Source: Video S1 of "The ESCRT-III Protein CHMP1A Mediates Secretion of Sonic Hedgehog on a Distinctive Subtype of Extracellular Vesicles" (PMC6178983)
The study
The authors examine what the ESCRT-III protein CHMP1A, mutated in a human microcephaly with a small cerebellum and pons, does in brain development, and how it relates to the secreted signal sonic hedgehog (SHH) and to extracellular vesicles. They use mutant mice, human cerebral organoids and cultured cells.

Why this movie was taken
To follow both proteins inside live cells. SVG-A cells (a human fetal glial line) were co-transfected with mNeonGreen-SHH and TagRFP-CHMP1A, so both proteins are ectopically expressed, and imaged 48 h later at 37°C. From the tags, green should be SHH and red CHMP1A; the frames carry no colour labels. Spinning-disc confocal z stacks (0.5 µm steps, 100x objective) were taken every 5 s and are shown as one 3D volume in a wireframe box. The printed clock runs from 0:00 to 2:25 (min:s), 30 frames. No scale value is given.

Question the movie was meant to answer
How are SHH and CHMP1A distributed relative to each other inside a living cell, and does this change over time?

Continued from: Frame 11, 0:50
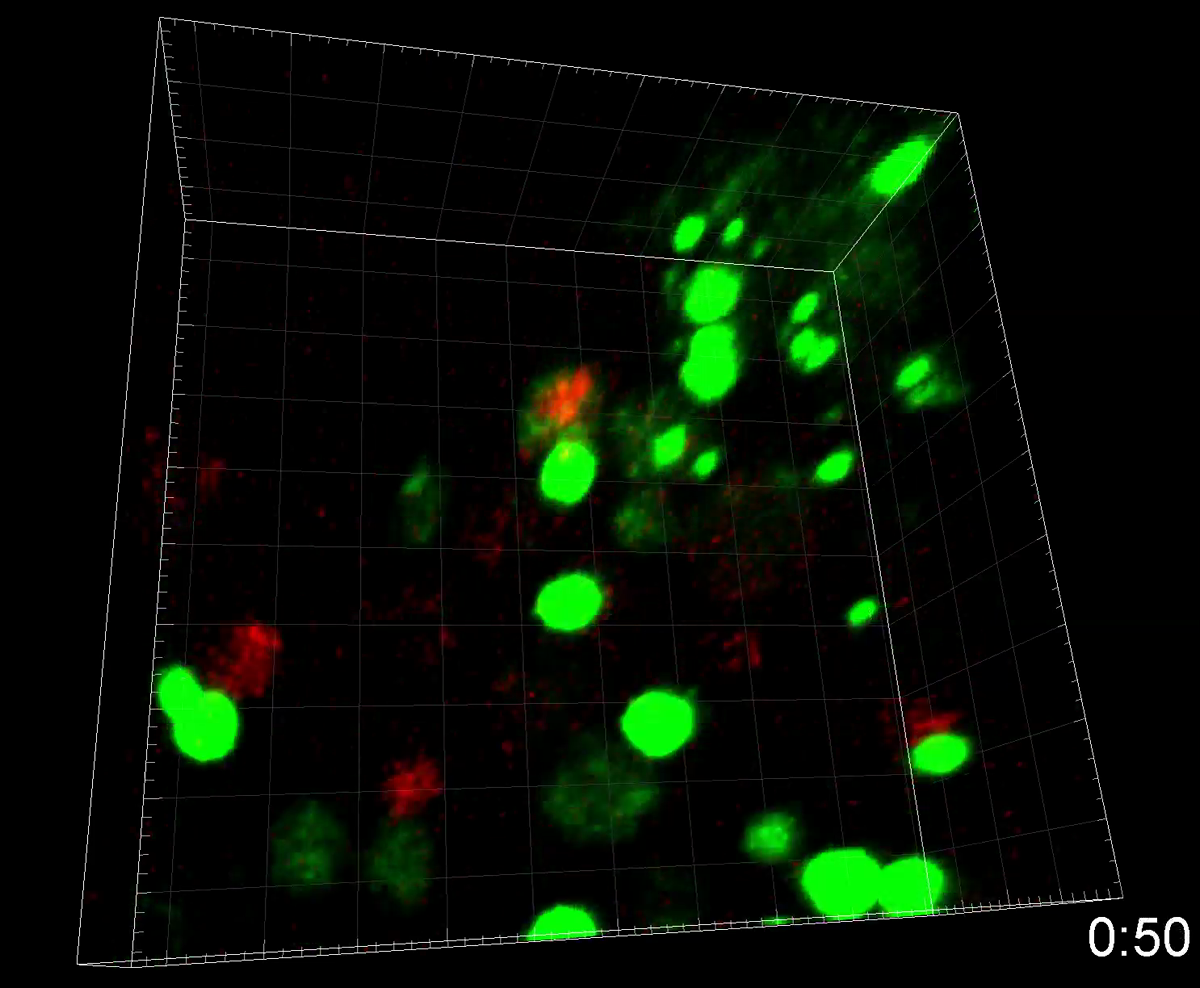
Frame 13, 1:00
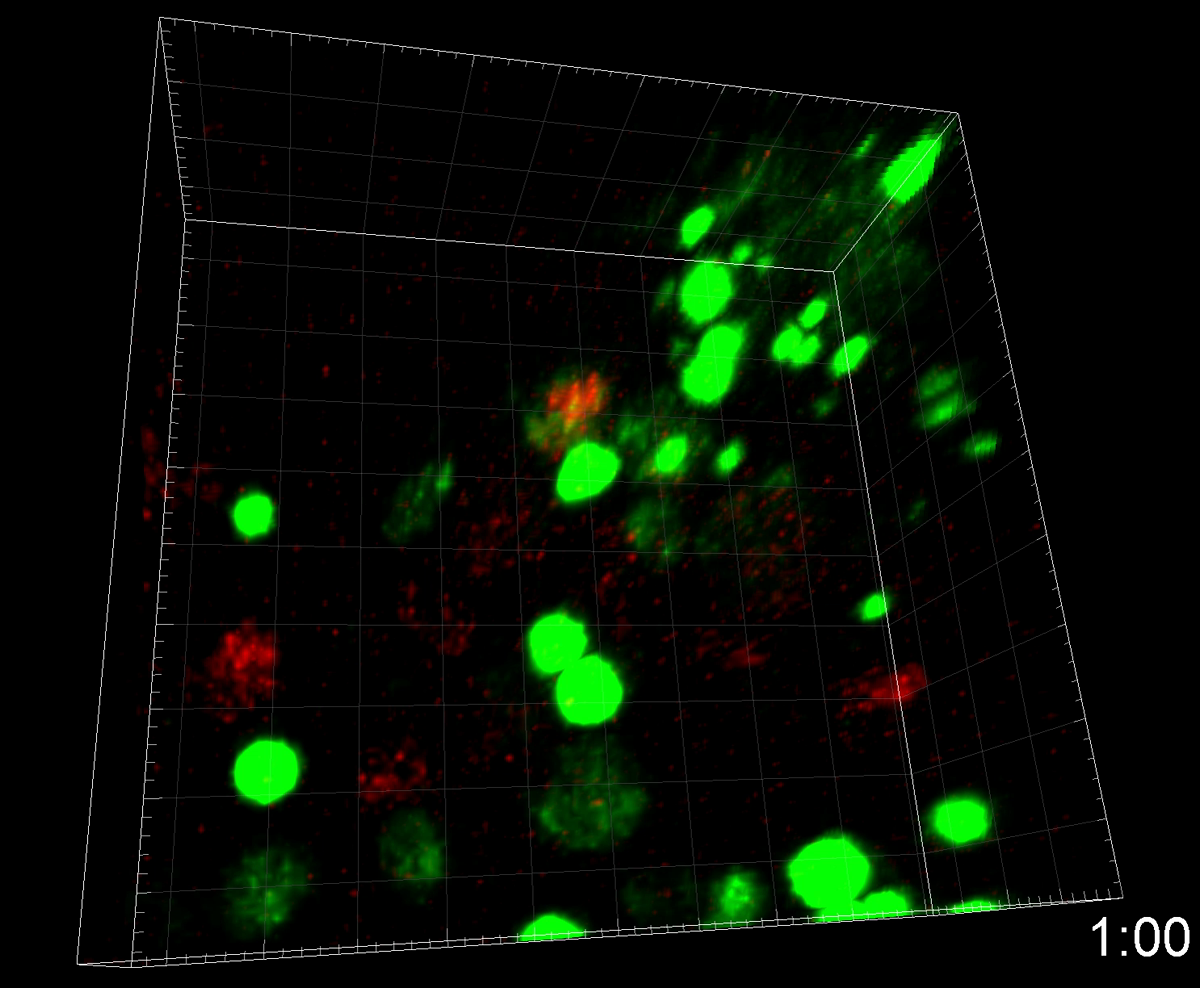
The SHH bodies are again leaving the CHMP1A assemblies they touched. At the repeatedly visited edge cluster, CHMP1A is clear of SHH by 0:55, then moves farther off by more than its own width and spreads into a looser streak by 1:00. That weakens my loose-tether idea and favours short encounters. On the opposite edge, a body still borders CHMP1A at 0:55 but moves off by 1:00, while CHMP1A largely stays put.

Two central SHH bodies converge over both steps until they touch. Both outlines remain, so this is contact without visible fusion.

At the persistent pair, CHMP1A still overlaps its dim SHH cloud as the bright body slides sideways. The other patch and dim cloud I had suggested were linked now move slightly opposite ways, so that case weakens.

CHMP1A speckle looks denser across the whole volume at 1:00, even away from clusters. Fine detail sharpens everywhere in this one step while total CHMP1A rises only about 10%, so it is probably a change in image rendering, not new ESCRT-III assembly.

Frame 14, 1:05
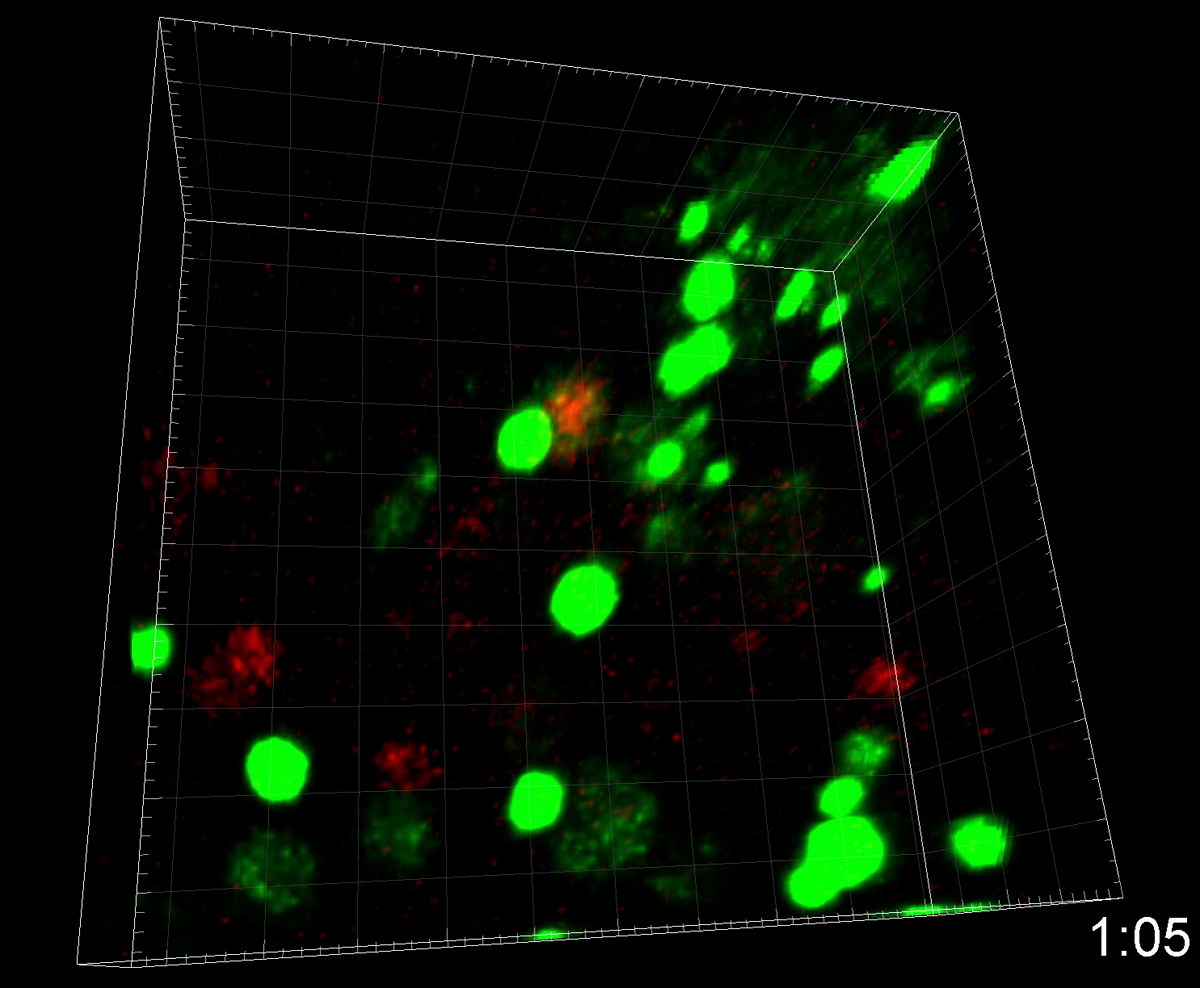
The CHMP1A at the persistent pair stays with its dim SHH cloud while the bright SHH body changes position around it. That body moves from one side of CHMP1A to another within 5 s, yet CHMP1A and the cloud overlap more fully than before. This strengthens the case that they share or adjoin a compartment, perhaps endosomal, independent of the bright body, although superposition along the viewing direction is still possible.

The two touching central bodies have apparently parted: two separate bodies now lie on either side of their former contact. Their sizes match those of the pair before contact and not one merged product, so this was probably another reversible encounter, though the jumps are too large to track identities.

The repeatedly visited edge CHMP1A cluster is compact again, so its looser streak was short-lived. Bright SHH bodies and a granular SHH cloud are stacked below it, but a gap remains. CHMP1A speckle is still finer than before 1:00 although its total signal is back to the falling trend, so nothing here suggests new assembly.

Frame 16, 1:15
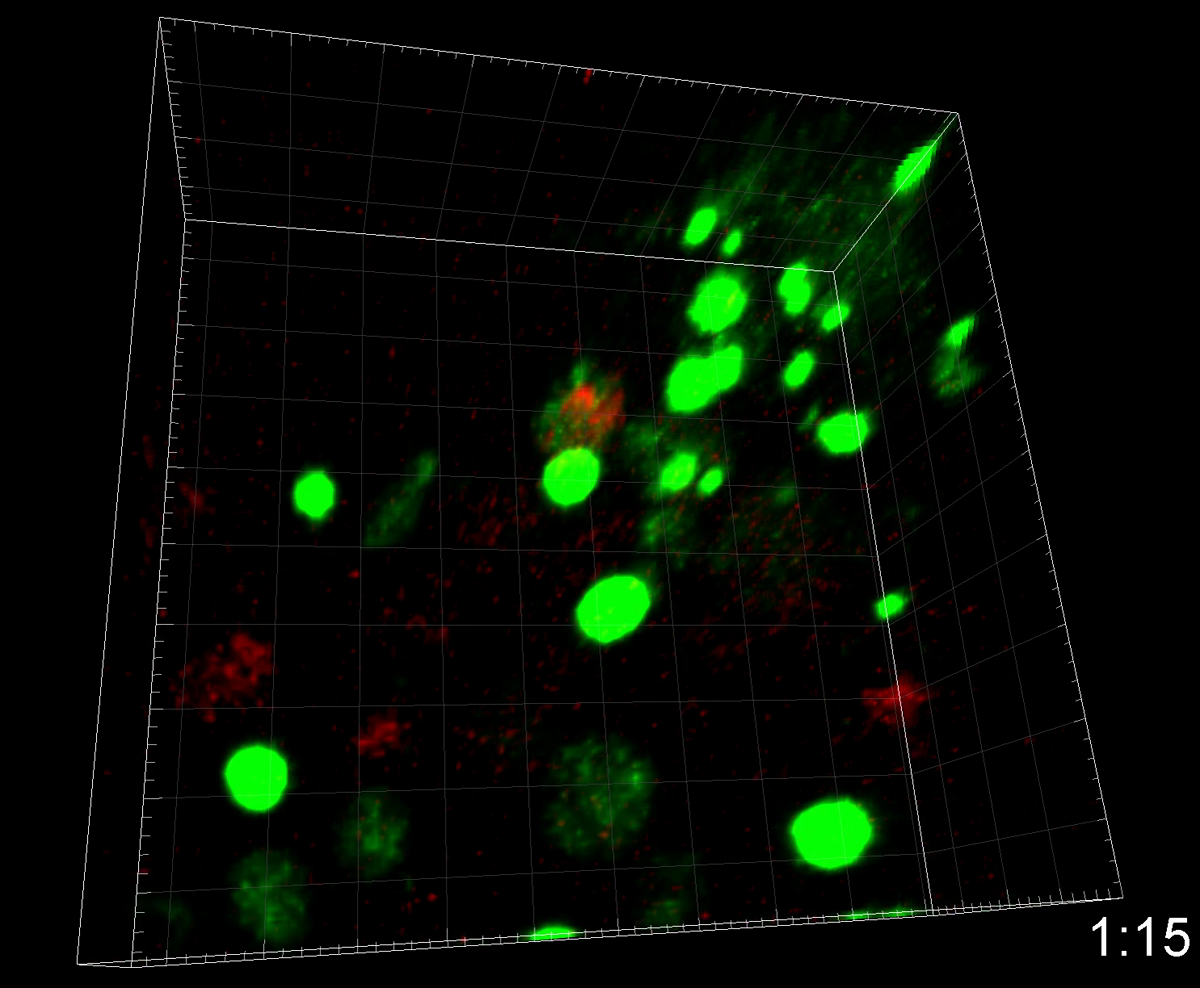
The SHH bodies turn over around CHMP1A again, and dim SHH remains its longest-lasting neighbour. At the persistent pair, the bright body stays put to 1:10 as CHMP1A draws away from it across the cloud, then moves beneath CHMP1A by 1:15. CHMP1A covers only one side of the dim SHH cloud at 1:10, so they may share a compartment in part or lie in adjoining ones.

A large dim SHH cloud also stays nearly in place after its bright neighbour leaves, again suggesting a separate SHH pool. By contrast, the second CHMP1A patch touches its dim cloud at 1:10 and separates by 1:15, so proximity there is intermittent.

Near the opposite edge, a small SHH body of constant size travels inward through both steps on one heading, covering about six of its own diameters in 10 s. If it is one body, this is unlike the back-and-forth wandering of the central bodies and fits directed, probably motor-driven transport. Below the repeatedly visited CHMP1A cluster, the SHH stack becomes one body without clear enlargement; dispersal is likelier than fusion, but 5 s sampling cannot exclude merging.

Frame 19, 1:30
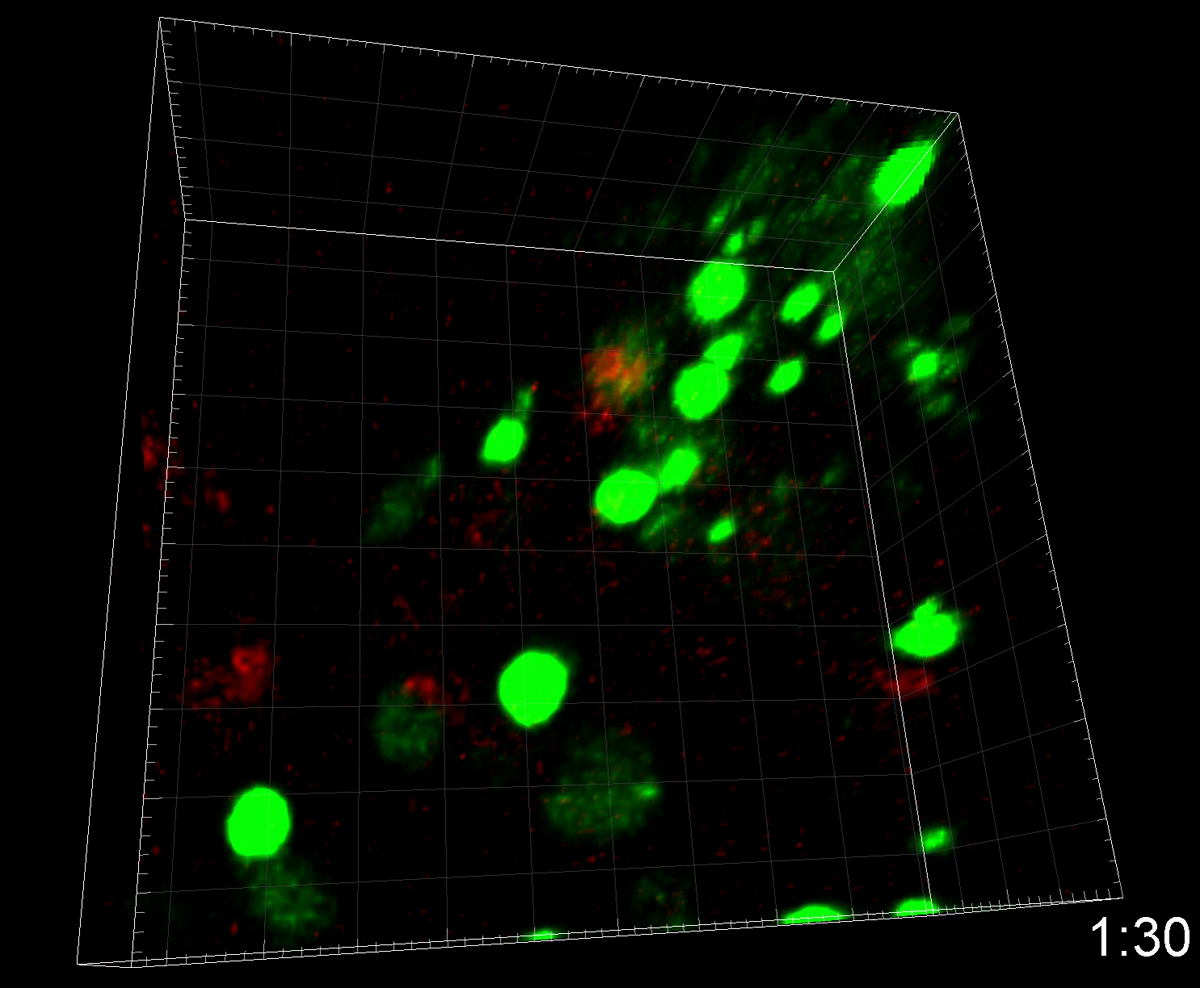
The CHMP1A at the persistent pair now travels with its dim SHH cloud. From 1:15 to 1:25 both shift toward the crowded SHH bodies, while the bright body separates and settles beside smaller ones. At 1:30 CHMP1A changes sides but still overlaps the cloud. Moving together supports linked or partly shared, perhaps endosomal, membranes better than chance superposition, though not cargo transfer.

As the first bright neighbour leaves, another arrives. The small body travelling inward from the opposite edge jumps again by 1:25 and then nearly stalls near the pair. If it is one body, it has covered about eleven of its own diameters in 20 s on a nearly constant heading, the clearest case here of directed, probably motor-driven transport.

The second CHMP1A patch regains contact as a dim cloud closes on it over three steps, so their separation was reversible. At the repeatedly visited edge cluster, an irregular SHH body touches CHMP1A at 1:20, one lies clear on another side at 1:25, then nearly touches again: more short encounters, if it is the same body. The bodies below it reach the volume's boundary and are cut off, so their loss need not mean fusion or secretion.

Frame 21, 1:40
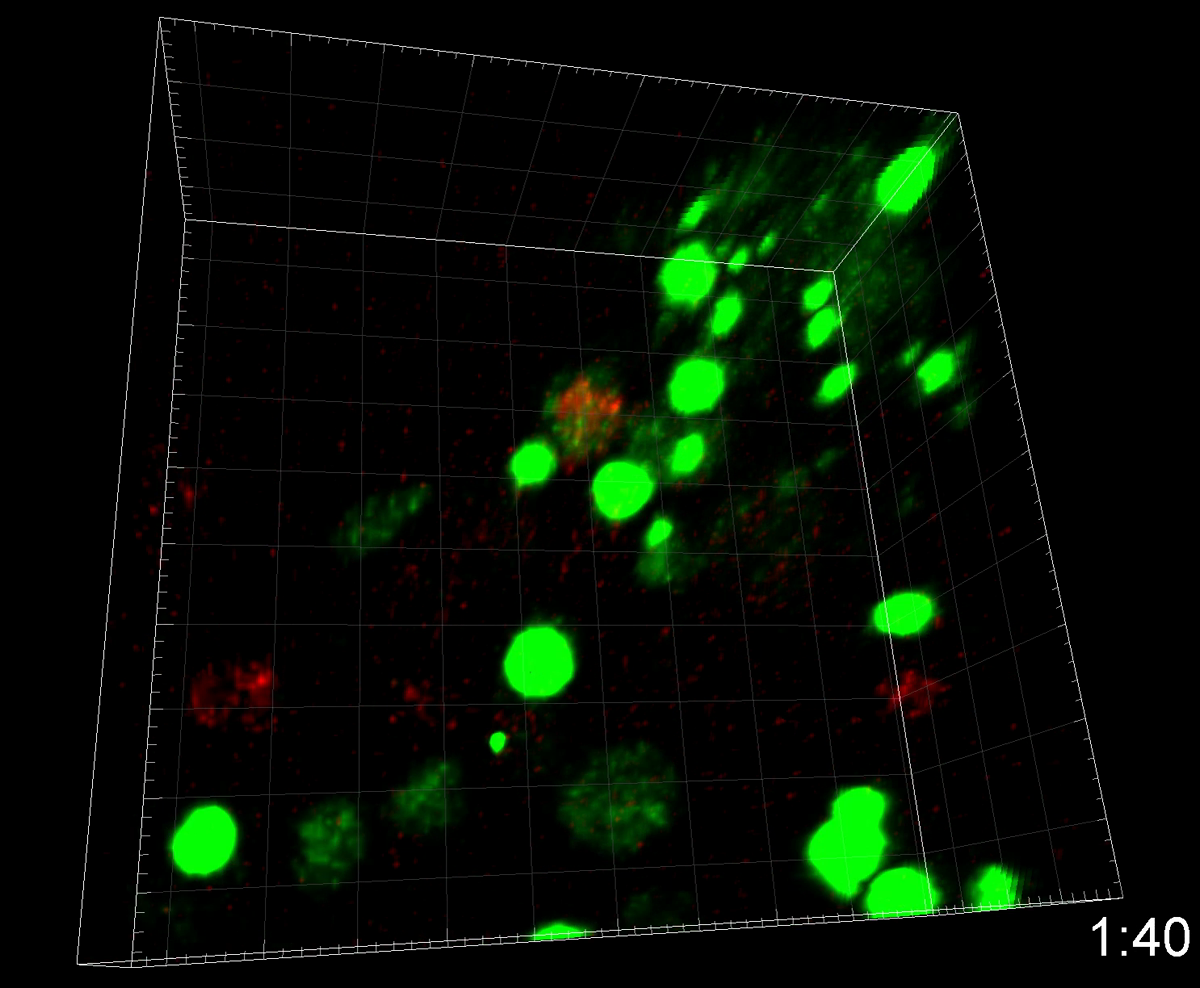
The CHMP1A at the persistent pair again moves with its dim SHH cloud, now away from the crowded column of SHH bodies. By 1:40 its grains are mixed through most of the cloud instead of lying to one side. Reversing direction together strengthens the case for a shared or linked compartment, perhaps endosomal, though it does not show vesicle budding. The bright body now visiting the cloud is smaller than its first neighbour and is probably the one that travelled in from the opposite edge: it lies away at 1:35 and reaches the cloud's border by 1:40. So one bright partner has replaced another while CHMP1A and the dim cloud stayed together.

The second CHMP1A patch stays in place while its dim cloud moves off, so that pairing is not stable. The repeatedly visited edge cluster remains clear of SHH, with a bright body less than its own width away.

Large SHH bodies enter across the volume's boundary over both steps. Two join in outline, but a notch remains, and saturated signal could hide a boundary, so contact is as likely as fusion. Near the opposite edge, a large resident SHH body moves outward, then partly back, more wandering than transport.

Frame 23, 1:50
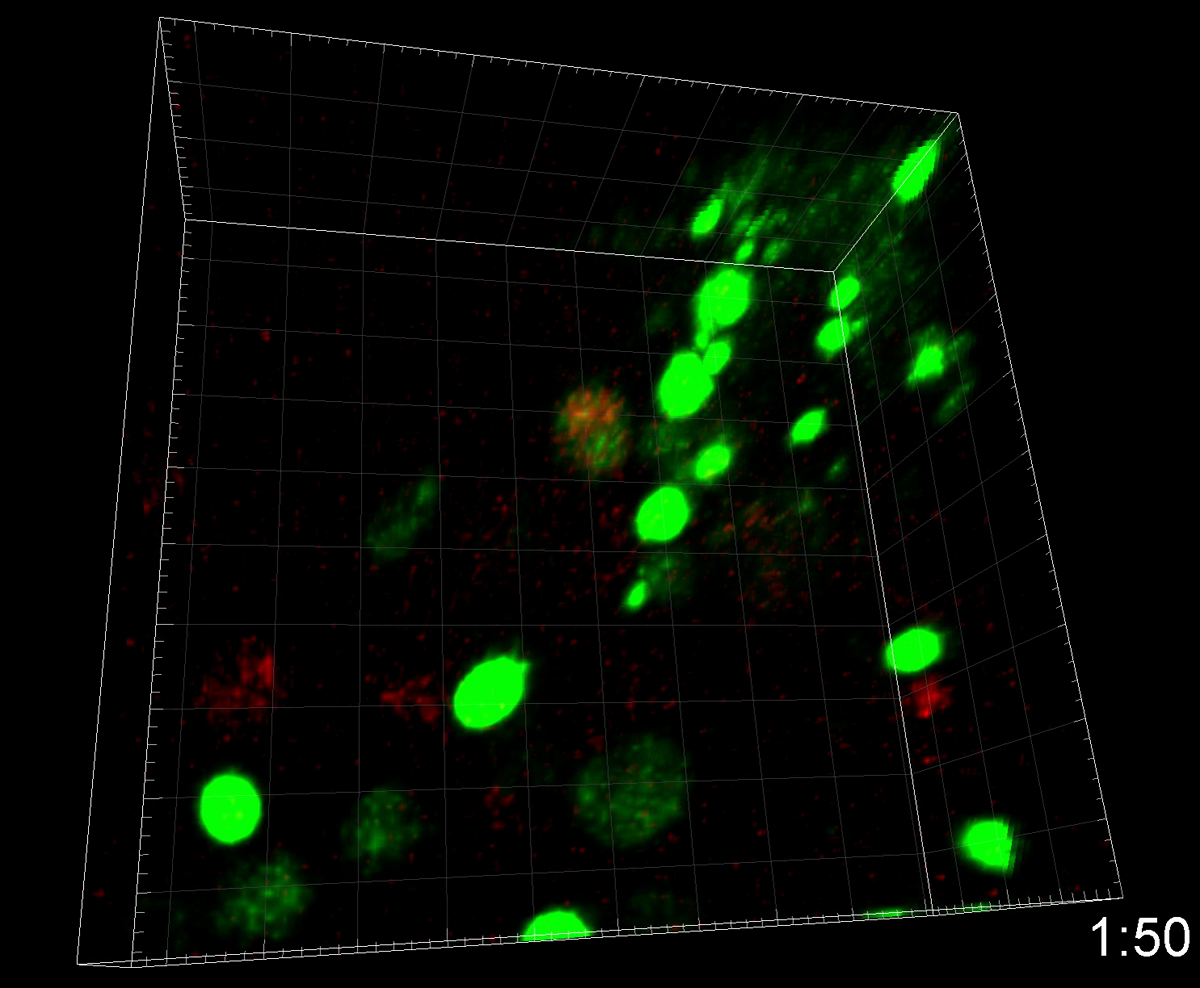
The CHMP1A at the persistent pair keeps its dim SHH cloud even after its second bright SHH neighbour is gone: that small body touches the pair at 1:45 and is absent from its side by 1:50. CHMP1A now lies mostly over one half of the cloud, so the compartment is only partly shared, but the association clearly does not need a bright body.

Elsewhere, bright bodies make new contacts. One moves toward the edge CHMP1A cluster, abuts it at 1:45 and lies close at 1:50. A central body travels until it borders a small CHMP1A patch; its elongated shape could be another body behind it, or movement while the stack was taken.

Two dim clouds near the opposite edge shift the same way by 1:45 while the adjacent bright body goes the other way, suggesting local flow or shared transport rather than drift; by 1:50 all three have nearly stopped.

The joined bodies appear as one large body against another at the boundary at 1:45, then are lost there except for a sliver, so fusion remains unresolved.

